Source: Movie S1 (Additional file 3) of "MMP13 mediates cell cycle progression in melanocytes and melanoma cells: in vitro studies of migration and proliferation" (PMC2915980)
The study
The authors use cultured mouse melanocytes (melan-a Hm) carrying HERmrk, a chimeric receptor with the outside part of the human EGF receptor and the inside part of the fish oncogene Xmrk, so that adding EGF switches on the signalling. They test what this signalling, and the matrix-cutting proteases (MMPs), do for migration and proliferation.

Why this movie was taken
It shows EGF-treated cells in a three-dimensional setting meant to resemble the dermis. Cells were embedded in fibrillar collagen (1.67 mg/ml), overlaid with low-serum medium containing EGF (500 nM in the methods) and kept at 37°C. Single panel, transmitted light, inverted microscope, 200-fold magnification; no fluorescent marker. Cells lie at different depths, so some are out of focus. The caption says one picture every 4 min for 48 h, but the file has only 346 frames (about 23 h at that interval), so the exact time span is uncertain. No clock or scale bar.

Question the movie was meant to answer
How do EGF-treated melanocytes behave inside a 3D collagen matrix: do they move, and what shapes do they take over time?

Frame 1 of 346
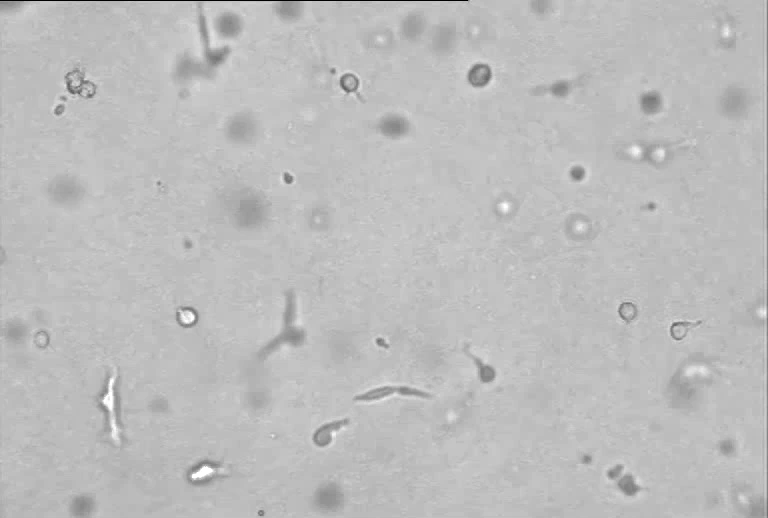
These melanocytes are pigment-lineage cells suspended in a mesh of collagen fibrils, a simplified dermis in which each cell must find grip and room on all sides. Their HERmrk receptor binds EGF outside and signals through the Xmrk kinase inside; in other work, Xmrk signals through the Ras–MAPK and PI3K pathways, STAT5 and the Src-family kinase Fyn [PMC2912872], which can drive division, actin remodelling and protease expression. To move here, a cell typically extends a protrusion along fibrils, anchors it through integrins, and pulls its body and nucleus through the pores, either squeezing through or cutting collagen with MMPs. The movie tests whether EGF-driven cells do this, and in what shape.

The population is mixed. Many cells are round, several have a round body with one tapering process, a few are stretched into spindles, and one carries about three arms. This frame is nearly a copy of the movie's last one and does not lead into frame 2, so these are shapes late in culture and say nothing about recent embedding. The cells are sparse and mostly solitary, so matrix contact should matter more than cell–cell contact. Small dark bodies may be debris, shed pieces or dying cells. One frame cannot show whether an elongated cell is travelling or merely anchored, nor which end leads.

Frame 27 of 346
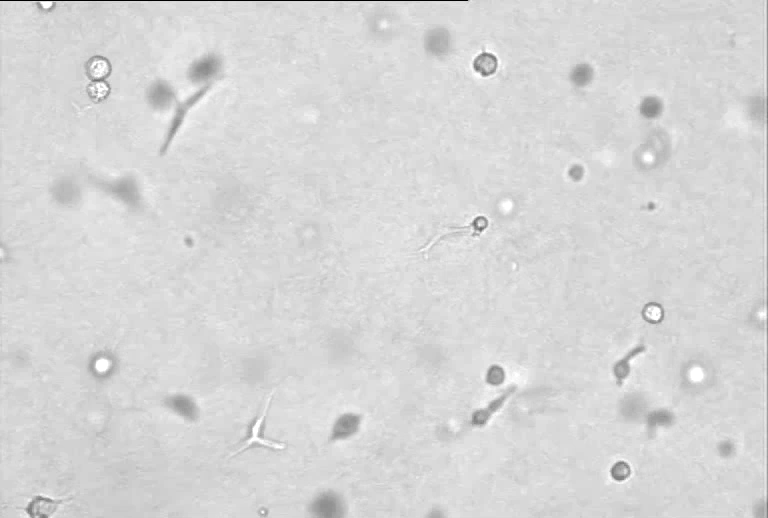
The EGF-treated melanocytes are already both probing and travelling. Two tailed cells at lower right each choose a new front and move about two and a half cell widths in under two hours. One drops its sideways process, grows another obliquely upward and flows through a brief hourglass shape into it. The other, first stretched between two ends, sprouts a side branch, gives up both older grips and follows the branch, with a small knob at its rear. The kept protrusion therefore leads and pulls, with actin growth and adhesion turnover the probable machinery; matrix cutting cannot be judged here.

Other cells test the matrix with little travel. One cell below mid-field draws in its spindle arms, becomes compact, then re-extends as a three-armed star, so its grip on the collagen is reversible. The central cell loses its processes on one side but keeps a long, fork-tipped one on the other, a switch from two-sided to one-sided polarity.

Two round cells develop tapered ends, while an upper cell withdraws all its processes and rounds up, perhaps before division or after losing grip. Many round cells remain still.

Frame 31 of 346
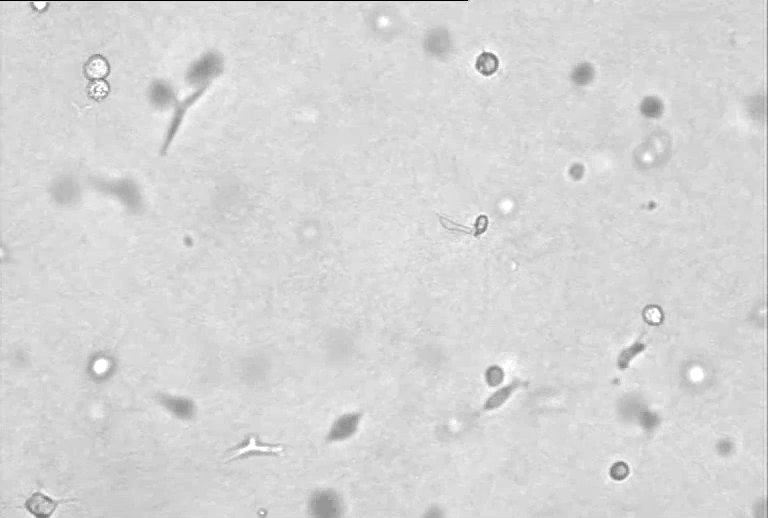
Two melanocytes now complete the pulling half of a migration step. In the pair of tailed cells at lower right, the leading process was already out, and the rounded rear moves up into it while the front tip stays nearly in place. One changes from ball-and-tail to a smooth spindle. The other shortens into its process and leaves a small body behind, perhaps a torn-off piece of its trailing edge, while a fine new extension appears ahead. Actomyosin contraction against a gripped front, with rear adhesions released, probably drives this; the elongated body suggests squeezing through pores, but whether MMPs widened them is not visible.

The other exploring cells retract without travelling. The central cell abruptly shortens its long process, which then points another way, while its body stays put. The three-armed cell withdraws one arm to a stub and keeps two opposed arms. Protrusion alone therefore does not commit a cell to move: probably only arms holding firm grip pull the body along.

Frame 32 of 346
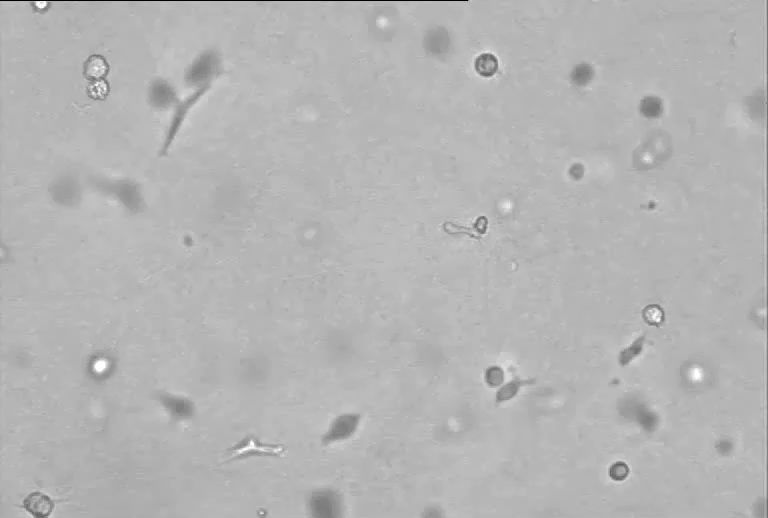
The spindle cell beside the round neighbour carries its migration step further: its rear tip lets go and is drawn in, the body shortens and advances, and a narrow process extends ahead. The rear gains more ground than the front, as expected if myosin contraction pulls the cell toward gripped collagen while actin growth renews the leading end. A small new projection near the round cell may be a second trial direction. That neighbour stays put, so the collagen is not simply carrying both cells along.

The other moving melanocyte is in a different phase. Its rear barely moves while its fine extension thickens into a tapered front, so protrusion now precedes pulling. The small body behind it remains in place, consistent with a shed rear fragment, although debris is possible.

The central cell's forked process becomes a smooth, blunt lobe and shortens slightly without moving the body. Its tip may have slipped on the fibrils, but the lobe is also broader, so cytoplasm may be starting to fill it; one frame cannot decide between retraction and the start of a step.

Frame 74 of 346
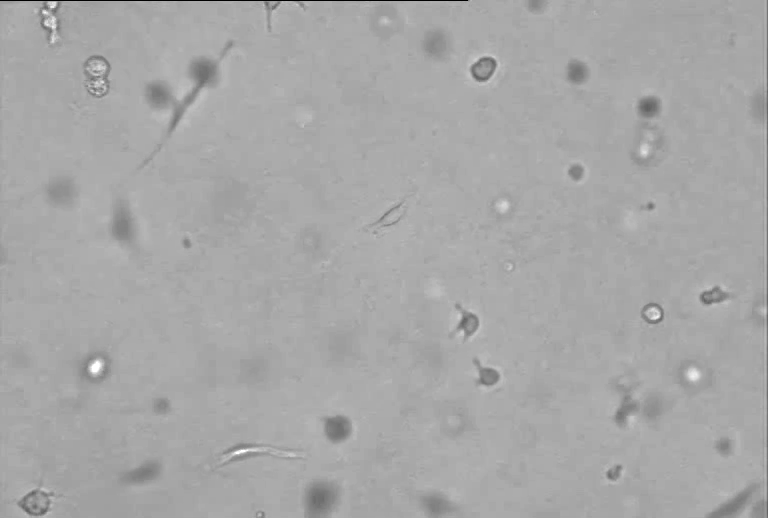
The EGF-treated melanocytes now travel by repeated cycles of stretching, pulling and compacting. The leading cell at lower right stretches into a long spindle, slides past its stationary round neighbour, draws its rear forward into a ball with a front process, then becomes compact and lobed about five cell widths from its start.

The central cell, so far only exploring, begins to travel. Its blunt lobe stays out and swells while the old body shrinks through a waist to a knob, so the process has become the new body. It then shifts through irregular shapes and re-forms a spindle. A blurred lower-left cell stretches out, splits off a small round piece that stays in place, and moves on, probably tearing off its rear. The narrow shapes suggest squeezing between fibrils; MMP cutting remains unseen.

The upper cell that had rounded up elongates, then pinches into two equal lobes within about two frames (64–66), and these settle side by side: very probably mitotic rounding and cytokinesis, though chromosomes are not visible.

The mobile cell of the close pair leaves its round partner. The former three-armed cell and the upper-left spindle lengthen largely in place. One round cell at lower right abruptly shrinks to a small, fixed remnant, probably cell death.

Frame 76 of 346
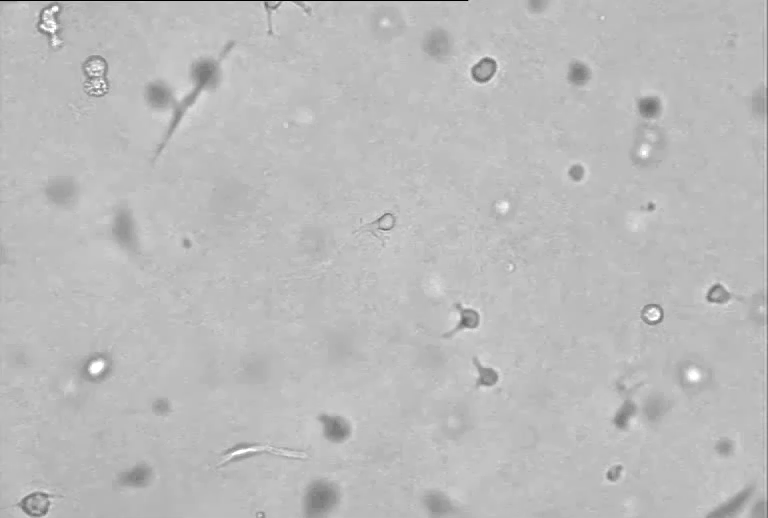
Several melanocytes release grip at one end and contract toward what still holds, within only two frames. The central cell withdraws its upper process completely, and its spindle body springs into a ball that shifts slightly toward the fine, branched processes remaining on the opposite side. That is what stored actomyosin tension should do once one set of adhesions fails, though whether those branches will now lead or are merely the last anchors is undecided.

The upper-left spindle also draws in its lower tip while its upper tip stays put, so the two-ended anchorage I proposed was temporary at best. The long, former three-armed spindle near the lower edge barely changes, so its grip probably still holds.

The mobile cell beside the stationary round neighbour turns from lobed to a compact wedge, advancing slightly with a thin process ahead. Elsewhere, the upper cell of a mid-field tailed pair lengthens a new side process without clear travel, again probing before pulling.

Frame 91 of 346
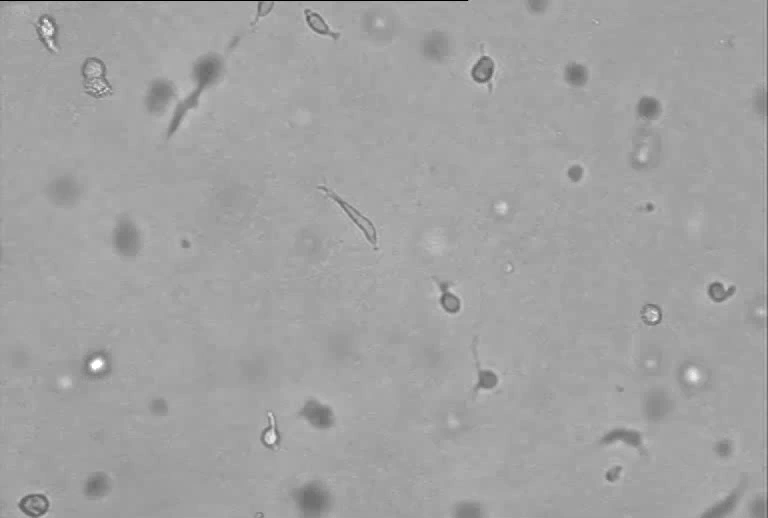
Several melanocytes now choose a new axis by growing side branches, keeping one and giving up the older grips. This favours the trailing-anchor reading of the central cell's fine branches: after they spread, new arms grow upward and toward the opposite lower side, the body flows between these, and the old branches disappear. It ends as a spindle on the new axis, modestly displaced.

The long spindle near the lower edge sprouts a side arm, then collapses abruptly into a ball, first from one end and then the other, leaving the new arm as its main process; the grip I thought was holding was only temporary. In the mid-field pair, the upper cell extends two competing arms, withdraws one, and moves its body toward the survivor. Its partner lengthens an arm without travelling. Probably the better-anchored arm wins because actomyosin tension pulls weaker ones free, although local signalling could also bias the choice.

The two upper daughters stay pressed together, and fine opposite processes appear at one side of the pair, so probably one daughter is beginning to respread, while the lower-left cell loses its processes and rounds up.

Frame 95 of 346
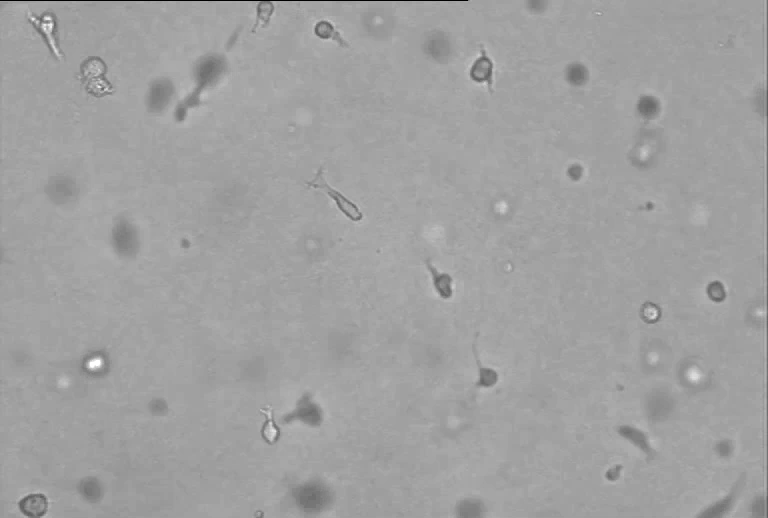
Two melanocytes now pull their bodies along newly chosen axes. The central spindle completes the reorientation described earlier: its lower tip detaches, recoils into a blunt rear and leaves a tiny speck at the old anchorage, probably a torn-off adhesion remnant. The opposite end spreads into a fork and advances, though less than the rear, so this fork is now the leading edge.

The upper cell of the mid-field pair puts out a forked front, then its rounded body flows forward through a waist, briefly forming an hourglass before keeping a single arm. The waist stays nearly fixed while the body passes, suggesting a tight collagen pore that the nucleus and cytoplasm squeeze through; a contractile actomyosin ring could look similar. Its lower partner keeps a long process without travelling.

Elsewhere, the hooked cell at right withdraws its arm and rounds up, and the lower-right two-armed cell drops one arm and straightens along the other, again selecting one axis.

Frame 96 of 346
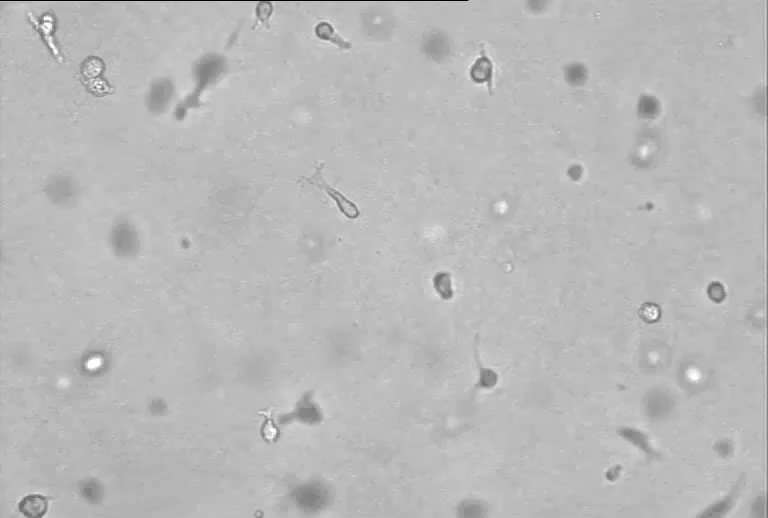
The upper cell of the mid-field pair gives up the single arm it had kept after squeezing forward. Within one frame the process is gone and the cell is a compact, slightly indented body in almost the same place. Had the tip held, contraction should have pulled the body toward it, so the tip probably lost its grip and the arm recoiled or was resorbed. That surviving arm was therefore only a provisional front, and the cell is again without a clear leading end. Its lower partner keeps its long process and does not travel, so the retraction is that cell's own and not a shift of the gel.

The central cell continues its step: its rounded rear edges forward while the fork spreads into finer branches, consistent with continued actin-driven probing ahead as the rear is pulled in. The small tailed cell near the top thickens its thin process into a blunt arm, and the lower-right spindle draws its far end into a longer taper; neither body clearly travels yet.

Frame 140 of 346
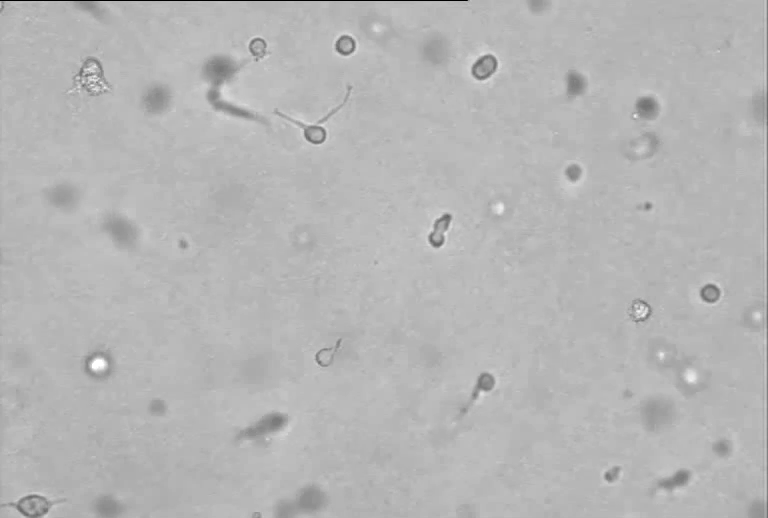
The melanocytes repeat the cycle of reaching, gripping and pulling, and several now gain clear ground. The central cell draws its rear toward the fork, confirming that end as its front. It then regrows a tail, loses it and finishes as a round body with two long, diverging arms, its direction again undecided.

In the mid-field pair, the upper cell regrows a branched front, compacts, extends again and advances in an hourglass shape, so the arm loss in frame 96 was only a pause. The returning waist fits squeezing through pores, though a contractile ring remains possible. Its partner swaps its process for one on the opposite side, its body almost fixed: polarity reversal without travel.

The small bright cell, which is the collapsed long spindle, forks, elongates and glides alongside an out-of-focus neighbour's arm, perhaps along shared fibrils, while that neighbour later contracts the other way. The upper daughters now show as two distinct, overlapping outlines, supporting the division; opposite processes about a cell width long extend from the pair and then retract, with no travel. The small tailed cell near the top pulls into its arm, then stays round, whereas the lower-left round cell regrows opposite processes in place. Rounding thus seems a reversible resting state in some cells.

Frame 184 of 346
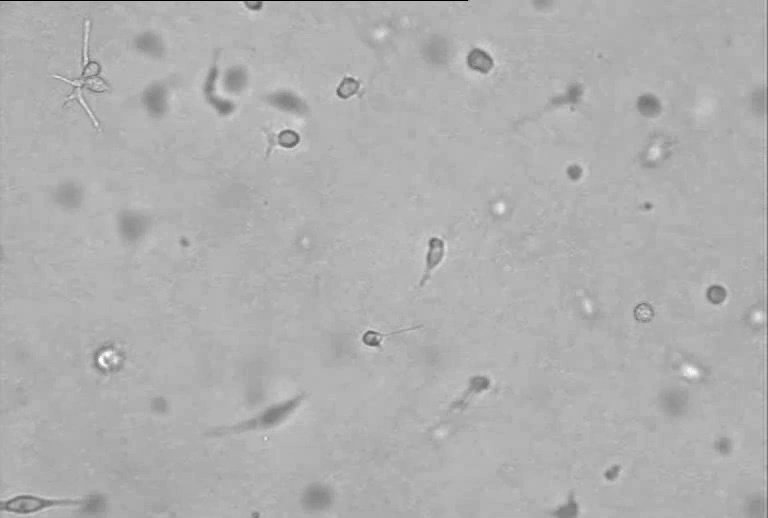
The melanocytes keep changing their leading side, and only some of these changes become travel. The central cell gives up its left arm and grows one at the lower left, so its two arms line up. The upper arm reaches the small cell near the top that had rounded up, stays there for roughly an hour and a half, then withdraws abruptly. The lower arm later shortens too, leaving the cell round and only about one cell width away. Contact could have triggered the withdrawal, but slipping grip or overlap at different depths would look similar. The touched neighbour, still for hours, sprouts processes soon after the arm arrives and shifts more than a cell width toward the central cell; contact or a shared fibril track may have woken it.

Another cell, which had come in from the top edge, reverses its polarity, grows a process back and follows it almost out of view. A faint hooked cell redirects its process, then moves its body after it, as a gripped front should allow. The hourglass cell instead repolarises downward with modest gain.

At upper left, one of two touching cells spreads long arms, probably widening its anchorage. A blurred cell nearby stretches and resolves into two bodies, either division or separation of overlapping cells.

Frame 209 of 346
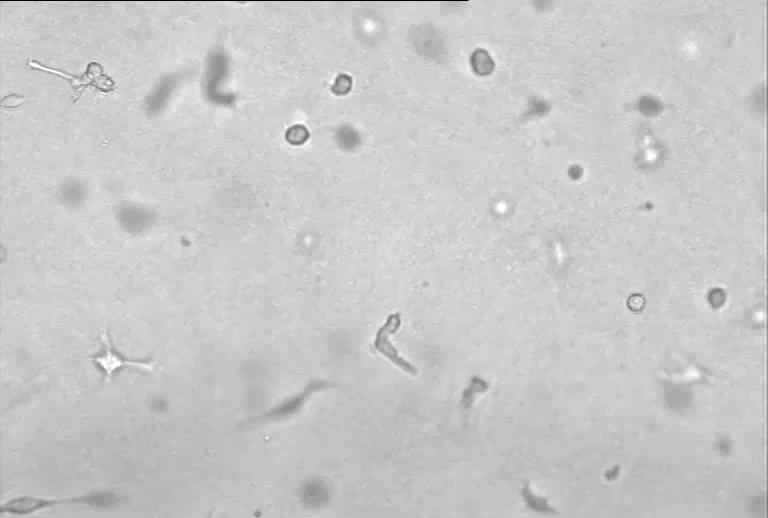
The mid-field hourglass cell now turns repolarisation into travel that brings two melanocytes together. It draws in its downward process, compacts, re-extends and pulls its body after it, leaving a tiny speck behind, probably a torn-off rear remnant. The faint hooked cell, coming from the lower edge, grows a second arm on the side away from the incoming cell, drops its old thin process and elongates along the new one. Their outlines meet in a bent shape; shared fibrils or traction through the collagen could guide such an approach, but chance is possible and fusion cannot be inferred. The hourglass cell's original partner stays behind, nearly in place.

The central cell regrows its lower-left arm, then withdraws it and rounds up almost in place, another failed step. The armed cell of the upper-left pair gives up its upper and then its lower arm, keeping one long, blunt-tipped arm, so its spread grip was temporary. The bright, round lower-left cell spreads several arms with its body nearly fixed, while the out-of-focus lower spindle extends a fine front and draws its rear forward.

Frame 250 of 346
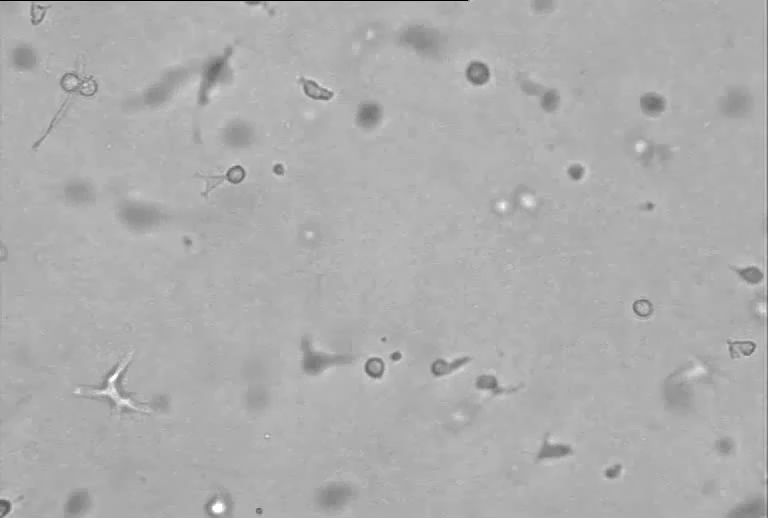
The central cell resumes travel after hours of turning in place. It sends out a thin process that forks, and its body follows for about three cell widths. On the way it grows two competing front arms; the shorter-lived one separates from the body near frame 234, compacts within a few minutes into a small round piece beside the cell, and stays behind when the cell moves on. The losing arm was probably held in the mesh while actomyosin tension pulled the body toward its rival until the neck parted, though a thread too fine to see may have lasted longer. The cell is now round again, with fine branches probing ahead.

The two cells that met part after about two hours: two bodies pull away along oppositely directed arms, which argues against fusion. Contact-triggered repulsion could explain this, but so could opposing traction alone. The left cell draws out a rear knob that tears off, then rounds up beside two small bodies.

The out-of-focus lower spindle grows an upward arm, compacts toward it and branches again, while the bright lower-left star lengthens its arms and shifts slightly. At upper left the two touching cells lose the long blunt arm and round up, keeping one lower arm.

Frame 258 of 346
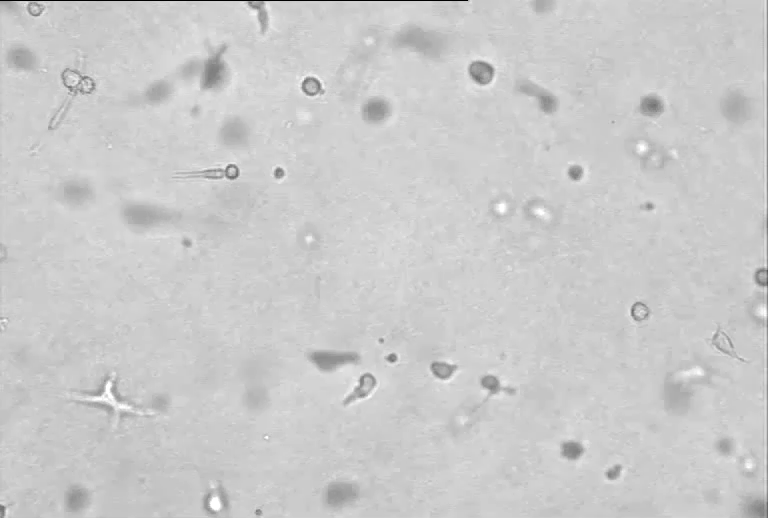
The left of the two cells that met leaves its rounded pause and starts a new step, showing the sequence clearly. A blunt bud forms on the side away from the small bodies, lengthens into a process, and only then does the body stretch and flow in after it. The small bodies stay behind, so they are no longer attached. Its former contact partner draws its arm steadily into a compact wedge with little displacement, so that arm probably yielded rather than pulled.

The central cell gathers its forked branches into one long, straight process with a thickened base while its body barely moves. Alignment along collagen fibrils is likely, with pulling still to come.

Elsewhere, retraction dominates. The out-of-focus spindle gives up its upward arm and tapers along the remaining one, a three-armed cell at lower right rounds up, the bright star shortens its upper arm, and the upper-left pair's long arm shrinks back. A hooked cell newly arrived at the right edge instead stretches into a two-ended spindle. The two upper daughters remain pressed together, and their joint outline changes from round to oblong as they shift against each other without travelling.

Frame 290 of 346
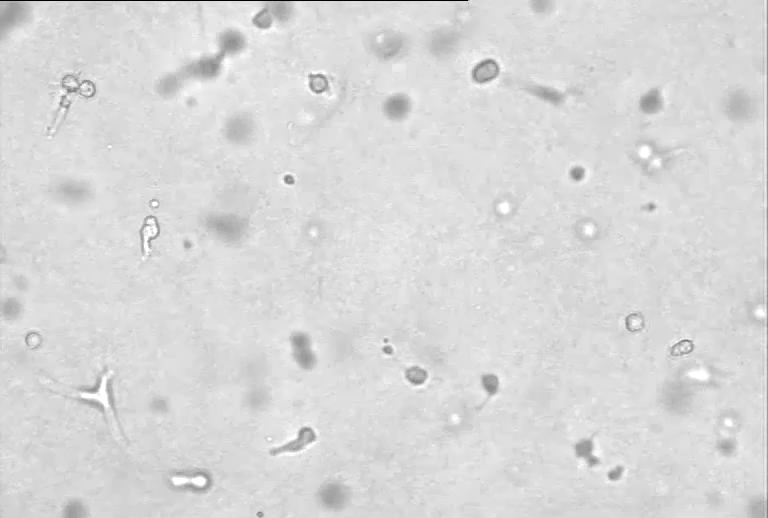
The central cell now delivers the pull that its long process had set up. The body first moves into the process while the tip stays nearly in place, so the tip was gripping. The cell then compacts, probes downward with fine branches, thickens one into a front and turns about a right angle to follow it. A second branch loses: it draws back along the neck, gathers into a bead beside the body, ends as a knob at the rear and is left behind as another small round body. A discarded arm, not the old tail, thus probably supplies this piece too, as happened before frame 250.

The left of the two cells that met advances about four cell widths by alternately rounding and re-extending in the same direction, so rounding need not erase polarity. The hooked cell at right lengthens, then draws itself into a compact oval nearer its stationary neighbour.

The small round cell near the top becomes a spindle and rounds again nearly in place, while the lower-left star exchanges arms without travelling. A bright cell near the lower edge rounds, then becomes a dumbbell: division is possible, but pore squeezing looks similar and no separation is visible.

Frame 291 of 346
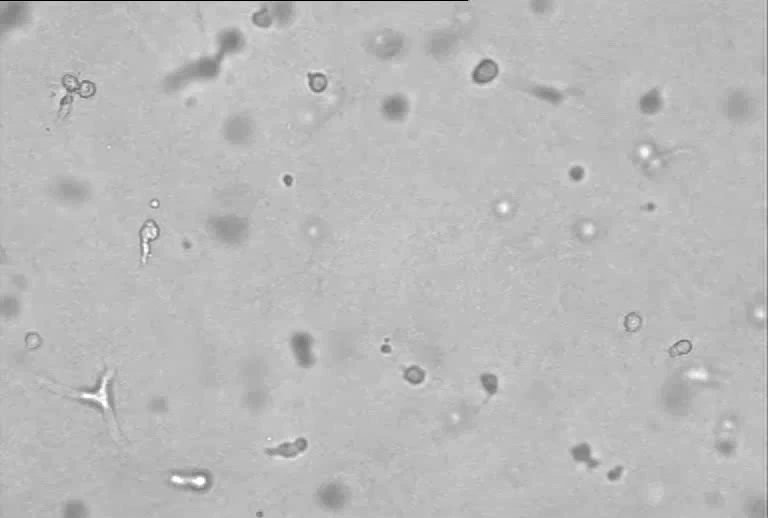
The left of the two cells that met, now a ball with a tail near the lower edge, is pulling itself forward. Its rounded rear shrinks to a knob while cell content moves into the process, which swells ahead of a waist. The rear advances more than the front tip, as expected if actomyosin contraction works against a gripped front. The waist stays roughly where the neck was, so the cell is probably squeezing through a tight pore, though a contractile ring could look the same.

The arm beside the touching upper-left bodies does the opposite: its tip has come off and the arm recoils past a speck that already sat on it in earlier frames. The speck may be a last adhesion site or stuck membrane, or simply debris.

The central cell, now far to the left with a small body behind it, edges its rear forward and lengthens its front slightly, continuing its step. The bright dumbbell's waist has partly filled in, which weakens the division reading, although a brightness or focus change makes this uncertain. The lower-left star stays anchored.

